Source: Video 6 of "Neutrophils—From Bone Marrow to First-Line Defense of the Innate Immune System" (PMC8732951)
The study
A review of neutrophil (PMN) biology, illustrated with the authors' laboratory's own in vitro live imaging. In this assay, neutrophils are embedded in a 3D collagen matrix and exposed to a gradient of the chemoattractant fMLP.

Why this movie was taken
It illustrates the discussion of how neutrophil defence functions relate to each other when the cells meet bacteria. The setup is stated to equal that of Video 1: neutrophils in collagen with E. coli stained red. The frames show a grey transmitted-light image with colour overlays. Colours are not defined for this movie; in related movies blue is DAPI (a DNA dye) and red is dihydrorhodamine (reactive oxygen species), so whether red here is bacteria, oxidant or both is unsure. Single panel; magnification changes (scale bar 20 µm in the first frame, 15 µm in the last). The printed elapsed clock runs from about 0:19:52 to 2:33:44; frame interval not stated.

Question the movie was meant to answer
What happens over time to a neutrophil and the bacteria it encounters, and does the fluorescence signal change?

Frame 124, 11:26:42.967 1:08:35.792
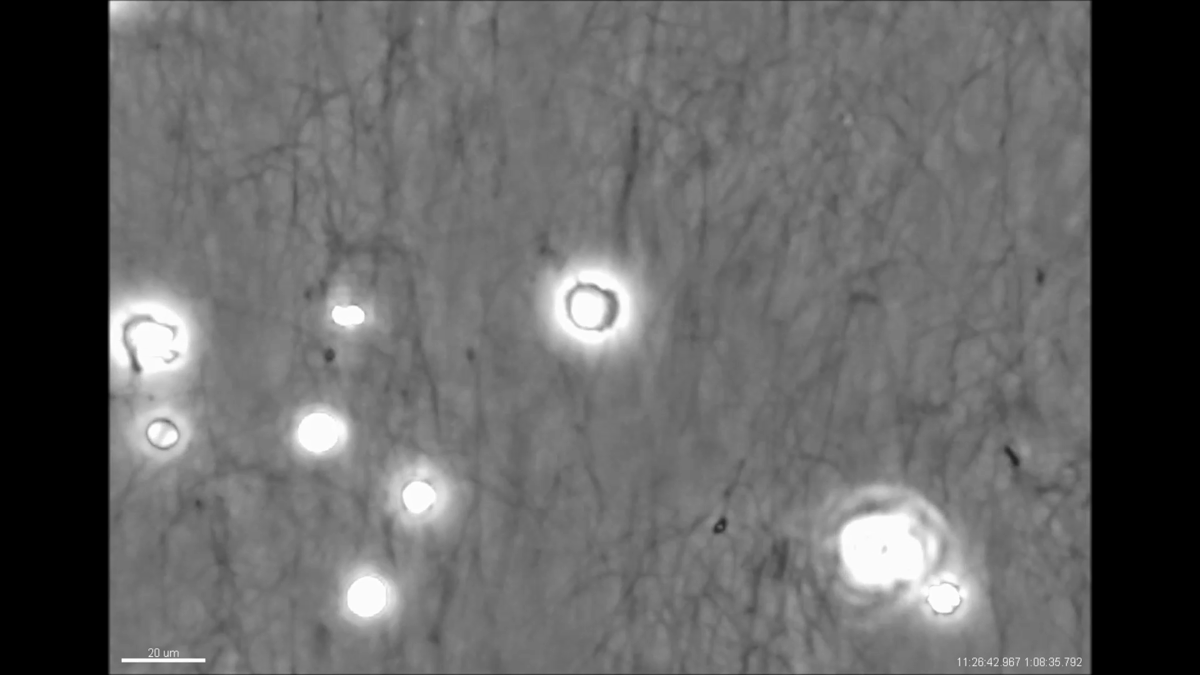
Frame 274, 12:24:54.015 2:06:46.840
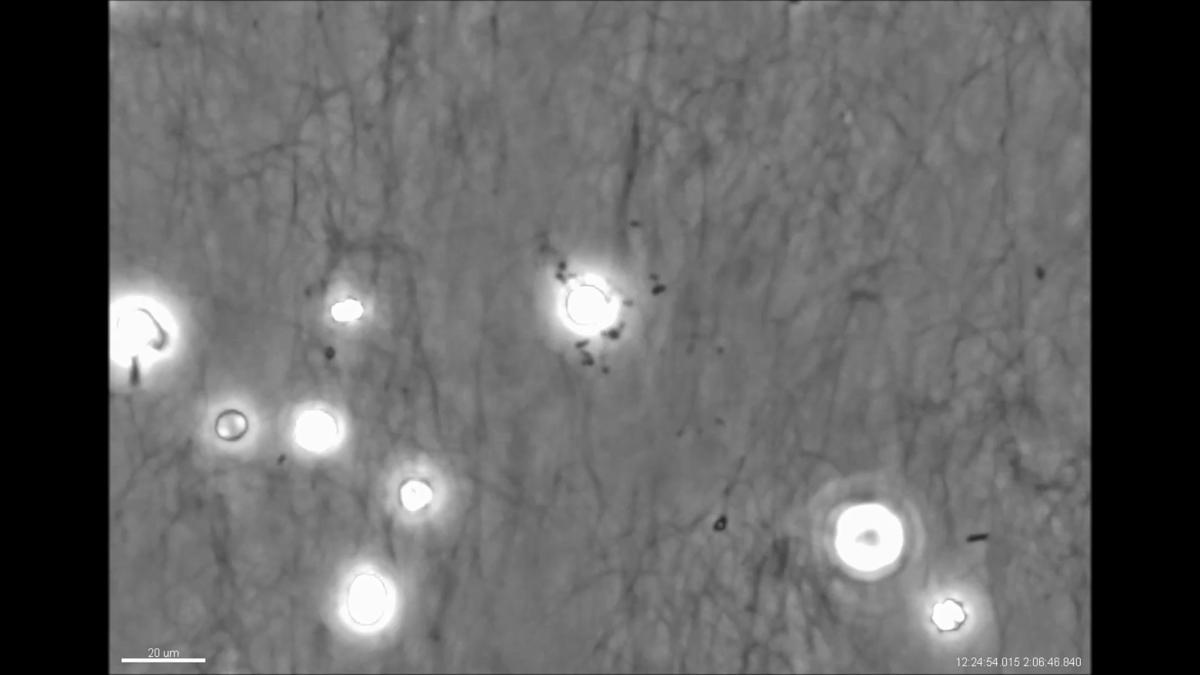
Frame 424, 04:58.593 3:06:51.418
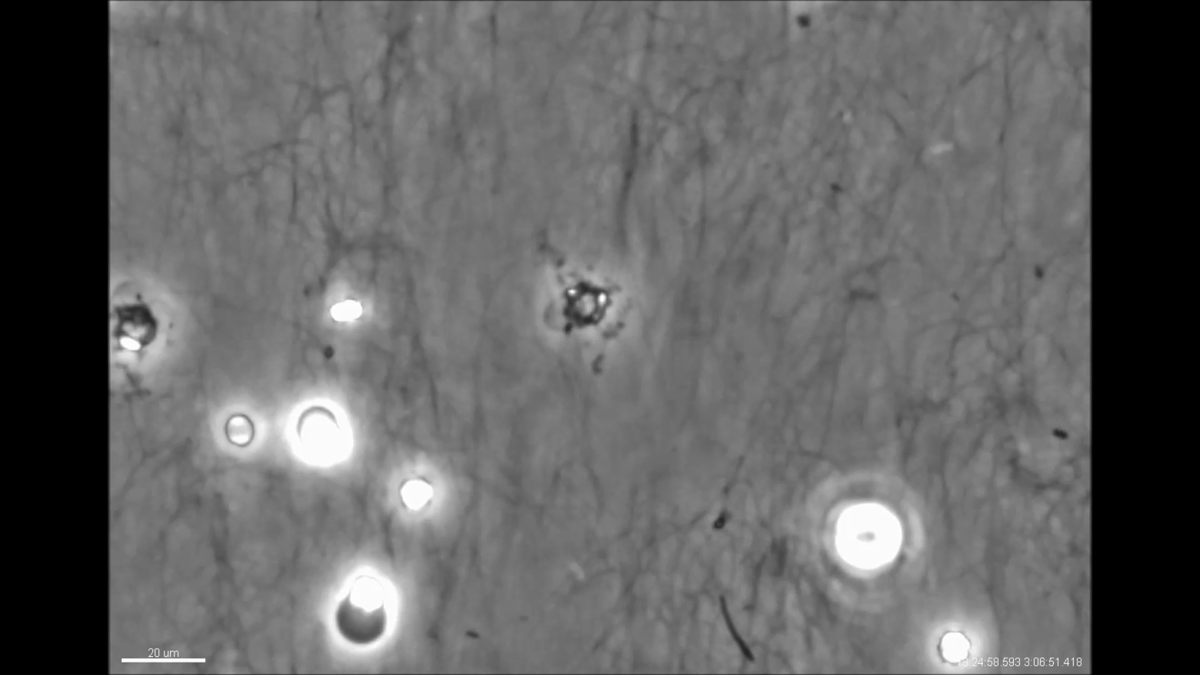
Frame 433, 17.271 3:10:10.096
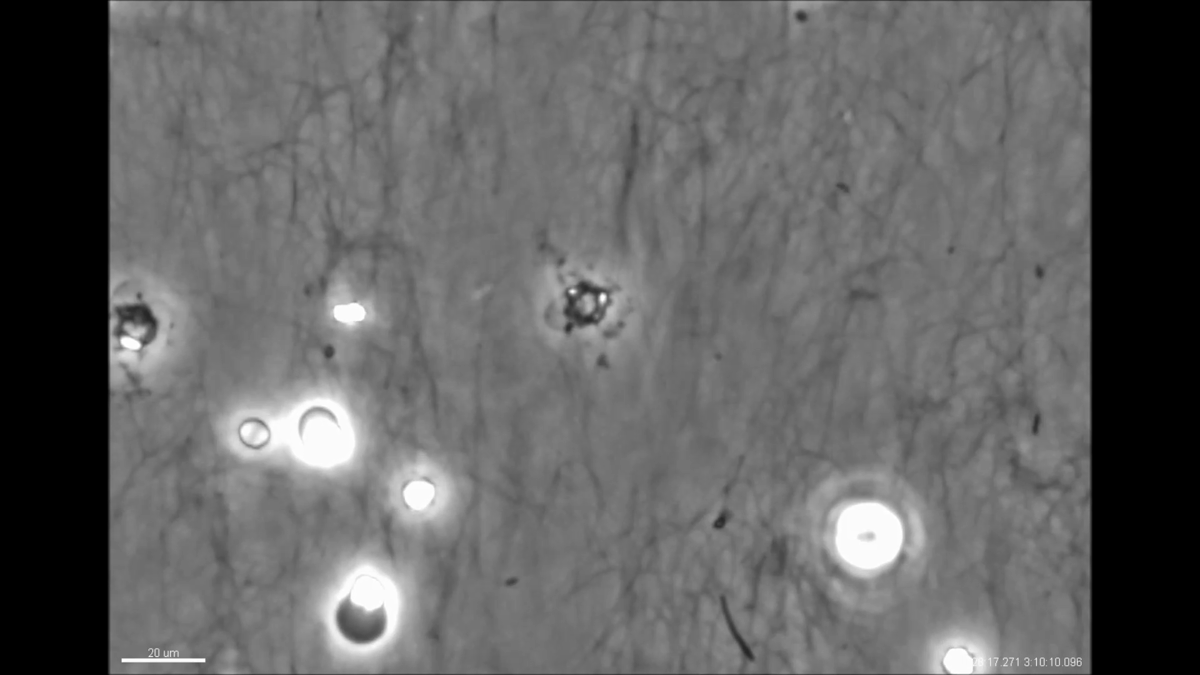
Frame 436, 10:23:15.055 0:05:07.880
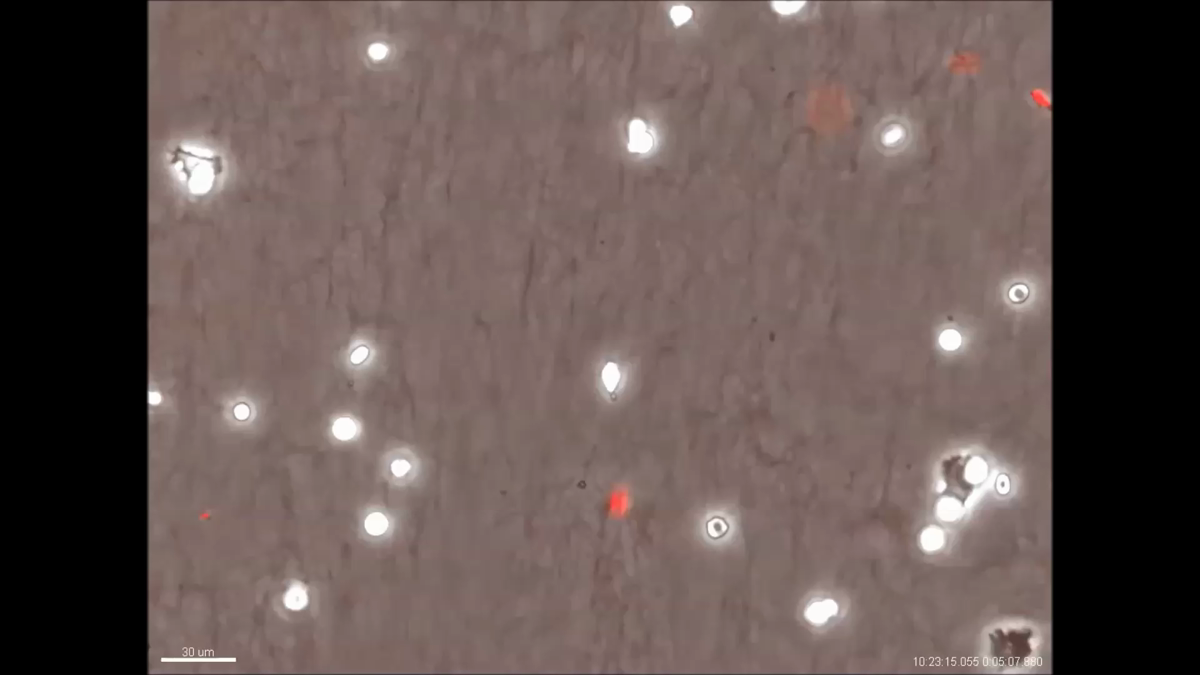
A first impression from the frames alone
A long-lived dark stalk seems to break into the small dark bodies before this neutrophil lyses. In the frames, this neutrophil carries a long looped dark process at 0:46. From about 1:00 a narrower dark stalk hangs beneath it for more than an hour. Around 2:20-2:33 the stalk is gone and scattered dark pieces lie in the same place. The cell then rounds and collapses to a dark remnant. The notes call the process a uropod and the later bodies probable bacteria, without linking them. If the stalk is the source, the bodies could be fragments of a neutrophil tail or retraction fibre, or a chain or filament of attached E. coli coming apart. Either reading would change what was 'released' by the central cell too. A uropod normally retracts within minutes, so persistence for over an hour in an arrested cell is unusual.

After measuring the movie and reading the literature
Snagged neutrophil tail gives way before cell bursts
In one white blood cell, a tail snagged on the gel lasted over an hour and then lost its outer end within about two minutes, seemingly leaving scraps behind while the rest shrank away; moving specks nearby, probably bacteria, were not shown to come from it, and about 35 minutes later the cell burst.

What is untested comes first: nothing labels the stalk or pieces, uptake of bacteria by this cell is not seen, and with every second frame missing no body can be traced to a source. All statements on the stalk rest on one cell.

In that cell a looped tail at 0:46 shortens by about 1:00 into a stalk about 9 um long, ending at a collagen fibre. It stays nearly in place until 2:12:27, about 73 minutes, fading and darkening once on the way. Failed tail retraction is known from Filamin-A-null neutrophils; snagging on the gel is inference.

Failure is quick and earlier than reported: from 2:12:27 to 2:13:52 the outer half loses much of its contrast and material appears just below. Four filter sizes and raw contrast agree on the loss; the neat balance of loss and gain does not survive a change of filter. An oblique rod and a patch then stay on the fibre to the end. The inner half dwindles over about 20 minutes without visibly splitting, partly under the growing halo.

A check in Video 5, where no bacteria are stated, moved my reading. One cell keeps a tail for about eight minutes; a dark bead stays at the tip position while the tail is drawn in. So a neutrophil tail in collagen can leave a remnant without bacteria. That favours tail material for at least some static pieces, and agrees with membrane left behind during NETosis on a surface. It is one bead from one cell.

The moving bodies are different. There are 8 detections in 6 frames, two of them before the stalk fails, and 0-3 of 63 control boxes match in that window. Against a special link, spots pass the stalk earlier, and 7 of 63 control boxes hold an equal burst at some time. They are probably bacteria; whether this cell released them or they swam in stays open.

The cell lyses between 2:47:56 and 2:48:53 and turns faintly blue. The central cell shows bodies, rounding and lysis without a comparable stalk, and the paper describes it as releasing living E. coli. Its account need not change on this evidence.

The first reader was right that the stalk is long-lived and goes before lysis, and partly right that it may leave pieces; the claim that it is the source of all the bodies is not supported. What remains new is one long-lived case. A membrane dye with a bacterial reporter, every frame kept, would decide.

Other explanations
1. The cell lets out ingested E. coli near the stalk, and the static pieces are bacteria stuck to the fibre (about 25%). For: the paper describes this for the central cell; there, bodies appear about frame 249, the cell rounds by 253 and lyses between 285 and 287; local cluster in 6 frames. Against: uptake not seen in this cell; exit not seen.
2. Free bacteria swim in and some settle; the stalk retracts separately (about 15%). For: spots pass the stalk earlier too; 7 of 63 control boxes hold an equal burst at some time; swimmers are in the field. Against: 0-3 of 63 boxes match in the same window.
3. Filament or chain of attached E. coli coming apart (about 4%). Against: it descends from the crawling cell's looped tail and its upper half does not split.
4. Focus or halo artefact (about 1% for the event). Against: drift at most 0.4 px; change seen in raw contrast and with four filters. The halo does affect the upper half.
1 and 2 are not well separated, and either can hold for the moving bodies under the best explanation. A cytoneme is unlikely: 150-250 nm and short-lived in print.

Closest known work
Nearest: PMC6138659 (opened, passages): in NETosis neutrophils adhere, leave membrane behind and round before rupture. Same: retraction, remnant, rounding. Differs: PMA on a surface, no bacteria, no hour-long collagen-tethered stalk. PMC8732951 (opened, source): E. coli release before NETosis in the central cell; no stalk. PMC3808352 (opened, passages): Filamin-A-null mouse neutrophils fail to retract the uropod; genetic, crawling cells. PMC7014225 (opened, passages): cytonemes bind bacteria and are shed; far thinner, short-lived. PMC7448108 (opened, passages): chemotaxis and NETosis imaged in collagen; no such tail in passages read. PMC11473597 (listed, not opened): migrasomes on retraction fibres. Left as new: only the hour-long persistence in one arrested cell and its failure about 35 min before lysis.

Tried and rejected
Simple dark-pixel counts and a first moving-spot count were contaminated by halo and a drifting round cell; replaced by a strict box with 63 controls. The control window of a check contains that cell and is unusable. Redness of bodies in the zoomed half does not settle identity: small bodies near the central cell are not distinctly red, unlike rods at lower right, but the halo biases the value and the left cell is absent. My first draft is corrected: 'none before' holds only for one threshold setting and 245-285; the Video 5 tail lasted about 8 min, not unseen; the inner half took about 20 min; matched loss and gain is dropped as evidence of transfer. Rejected: loss at 2:20-2:33. Video 4 is too coarse for tail remnants.

